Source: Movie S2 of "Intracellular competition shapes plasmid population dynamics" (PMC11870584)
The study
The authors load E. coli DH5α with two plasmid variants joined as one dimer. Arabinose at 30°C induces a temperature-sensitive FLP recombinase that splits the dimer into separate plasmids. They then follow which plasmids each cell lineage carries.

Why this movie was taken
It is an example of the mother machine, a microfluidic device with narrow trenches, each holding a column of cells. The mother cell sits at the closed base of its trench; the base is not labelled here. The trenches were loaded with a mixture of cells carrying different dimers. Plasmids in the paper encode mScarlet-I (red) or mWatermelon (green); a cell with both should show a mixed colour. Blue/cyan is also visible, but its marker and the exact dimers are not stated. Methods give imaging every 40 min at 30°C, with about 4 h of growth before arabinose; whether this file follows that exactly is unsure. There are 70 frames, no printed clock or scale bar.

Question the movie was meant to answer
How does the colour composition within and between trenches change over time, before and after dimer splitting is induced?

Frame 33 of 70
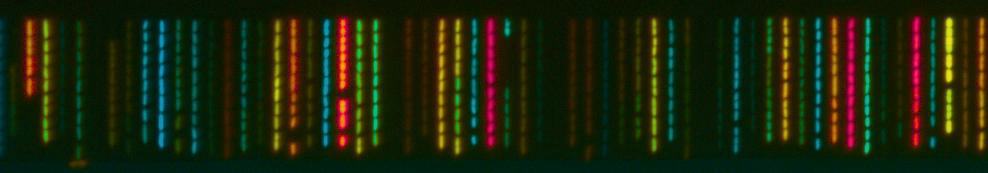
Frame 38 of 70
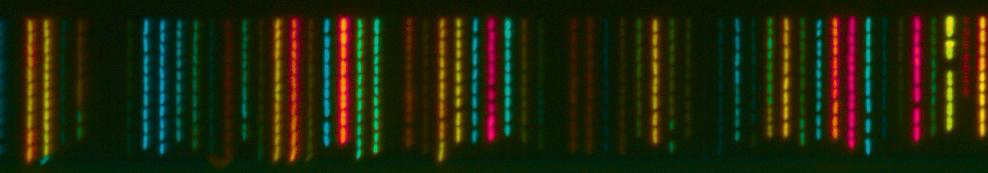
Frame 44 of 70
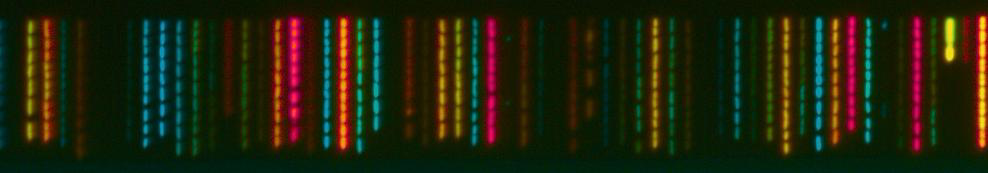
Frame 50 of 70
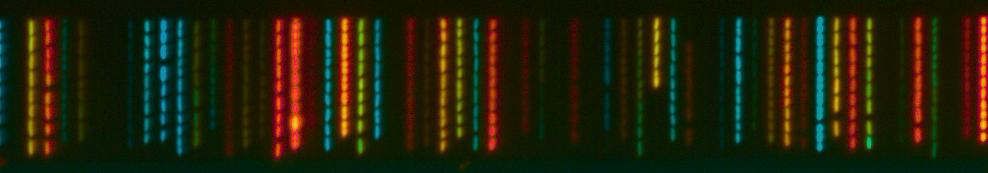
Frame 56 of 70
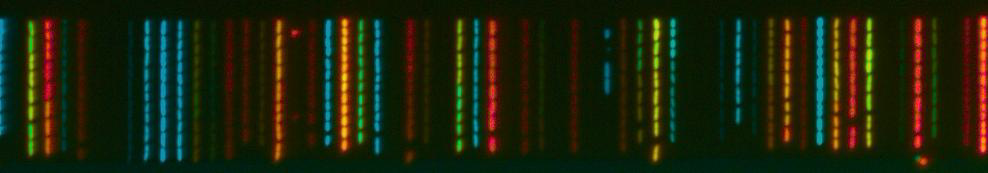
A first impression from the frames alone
A newly mScarlet-I-dominated family becomes brighter and wider than the mScarlet-I-only reference trenches, then vanishes. Seen: the family reaches the mScarlet-I end around frame 42. From about frame 44 it looks wider and brighter than the two trenches that were mScarlet-I-only from the start. It produces a swollen cell around frame 50, and nearly all of it is gone by frame 56. Inference: losing a partner that shares copy-number control should bring the winner up to about the single-plasmid level, not above it. Overshoot could mean a copy-number-raising variant, multimers, slowed growth that reduces dilution, or a stronger reporter than in the references. A plasmid that wins inside the cell but harms its host would be a direct conflict between levels of selection.

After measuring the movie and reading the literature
One over-bright red bacterial family vanishes from trench
After one plasmid took over a single bacterial family, its cells glowed about 40% more than three comparable red families and then disappeared between two frames; why it brightened and how it was lost are untested, and most other families that brightened survived.

The decisive tests cannot be run on this movie: raw brightness, plasmid copies, plasmid sequence and single-cell growth are all absent. What follows is one lineage.

Seen: the family began yellow, with both plasmids, and was red-only by about frames 41-43. It then brightened further. Across frames 46-54 its displayed red was 2689, against 1862, 1846 and 1986 in 3 of 3 red-only comparators, about 1.4-fold; red clips, so the real ratio is unknown and probably higher. The claimed extra width is weak, because a reference trench was as wide earlier. Shifts from pink to orange at some frames affect all pure-red trenches and are rendering. One swollen cell moved down the trench at frames 48-50. The column was full at frame 55 and gone at 56, leaving a drifting speck that did not grow.

The one comparable family, x=917, started with similar colours, became red and stopped at about the reference level. Overshoot is therefore not universal, although the two may not carry identical plasmids.

Does brightening lead to loss? Of 38 bright trenches, 8 brightened at least 1.4-fold and 7 of these persisted; 5 of the other 30 were lost. The movie does not support a general link. Against this reassurance, our family had the largest rise, and none of the survivors is a proven red-only overshoot: the brightest, x=342, still has green.

Did growth slow? Measurements disagree. Pattern stretch at frames 49-51 was 1.41-1.59 against a control median of 1.78, with 9 of 51 controls as low as 1.59. But the fits were not identical in method, similar low values came before the main jump, and regrowth after frame 45 was mid-range. Slower dilution, extra plasmid copies, multimers and a stronger reporter all remain untested. So does death versus ejection: a second trench emptied in the same interval, but it had already detached from its base.

The source text read and Figs 1-3 do not describe the event; Figs 4 and 5 were not opened. Movie S3 shows a broad spread among red-fixed measurements, with 1.4 times the typical level in its upper tail. PMC9263177 already describes bright, slow or non-growing cells attributed to ColE1 plasmid overload, and chambers lost when they die. What is left as new is one unexplained sequence of winning, overshooting and vanishing, too little to claim a selfish plasmid harming its host.

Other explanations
1. Copy-up mutation, runaway replication or multimers burdening the host, about 20%. For: excess over 3 of 3 comparators, swollen cell, loss; FLP can re-form multimers (Fig 2I). Against or neutral: column still dividing at 45-54, regrowth at 45->46 unremarkable, no DNA measurement. Test needed, not possible here: copy count, multimer gel and sequence from recovered cells.
2. Stronger reporter or a different plasmid than the comparators, about 10%. The exact dimers are not stated. Against: x=917 began at similar red (1274 vs 1394) and green (1056 vs 1136) yet stopped near reference level; similarity of colour does not prove the same dimer.
3. Mainly slowed growth/host stress unrelated to plasmid, about 10%. Evidence mixed, as above.
4. Display artefact, about 5%. Explains much of the width and orange core, not the excess.
Loss by ejection versus death: unresolved. x=440 emptied at the same frame but had a gap at its base from 52; this column had none through 55. Cells/debris lay at its exit at 48 and 55.

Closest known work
Nearest: PMC9263177 (opened): ColE1-type plasmids in a microfluidic device give a high-fluorescence tail, elongated slow-growing cells and 'non growing bright cells (likely due to plasmid overload)'; chambers become unusable when such cells die. Same: bright abnormal lineage and loss of a chamber. Differs: copy number was set by inducer and measured, with no within-cell winner. Left as new: only the sequence win -> overshoot -> loss, in one lineage, with growth arrest not shown.
PMC3847955 (opened): dilution sets stable-protein level, but constant synthesis is an oversimplification.
PMC2827543 (opened): multilevel model of copy-up cheater plasmids.
PMC7935883 (opened): single-cell plasmid counts, context.
PMC7500096 (listing only): intracellular plasmid competition.

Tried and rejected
Width as independent evidence: reference widths drift to the same values. Orange core as returning green plasmid: undecidable because red clips and whole frames recolour. 'Brightening predicts loss': 1 of 8 brightened versus 5 of 30 others lost, not supported; small numbers, and x=440, 507 and 950 also brightened somewhat (below 1.4x by block medians) before loss. Slowed growth as the cause: mixed and not kept as a claim. Total-intensity pattern fits gave inconsistent stretch (1.08-1.53). Matching growth measurement in the red-only references was not made. Field-wide flow event: only x=440 also emptied at frame 56. Automated loss search gave 9 flags at 8 trenches, not all checked by eye.

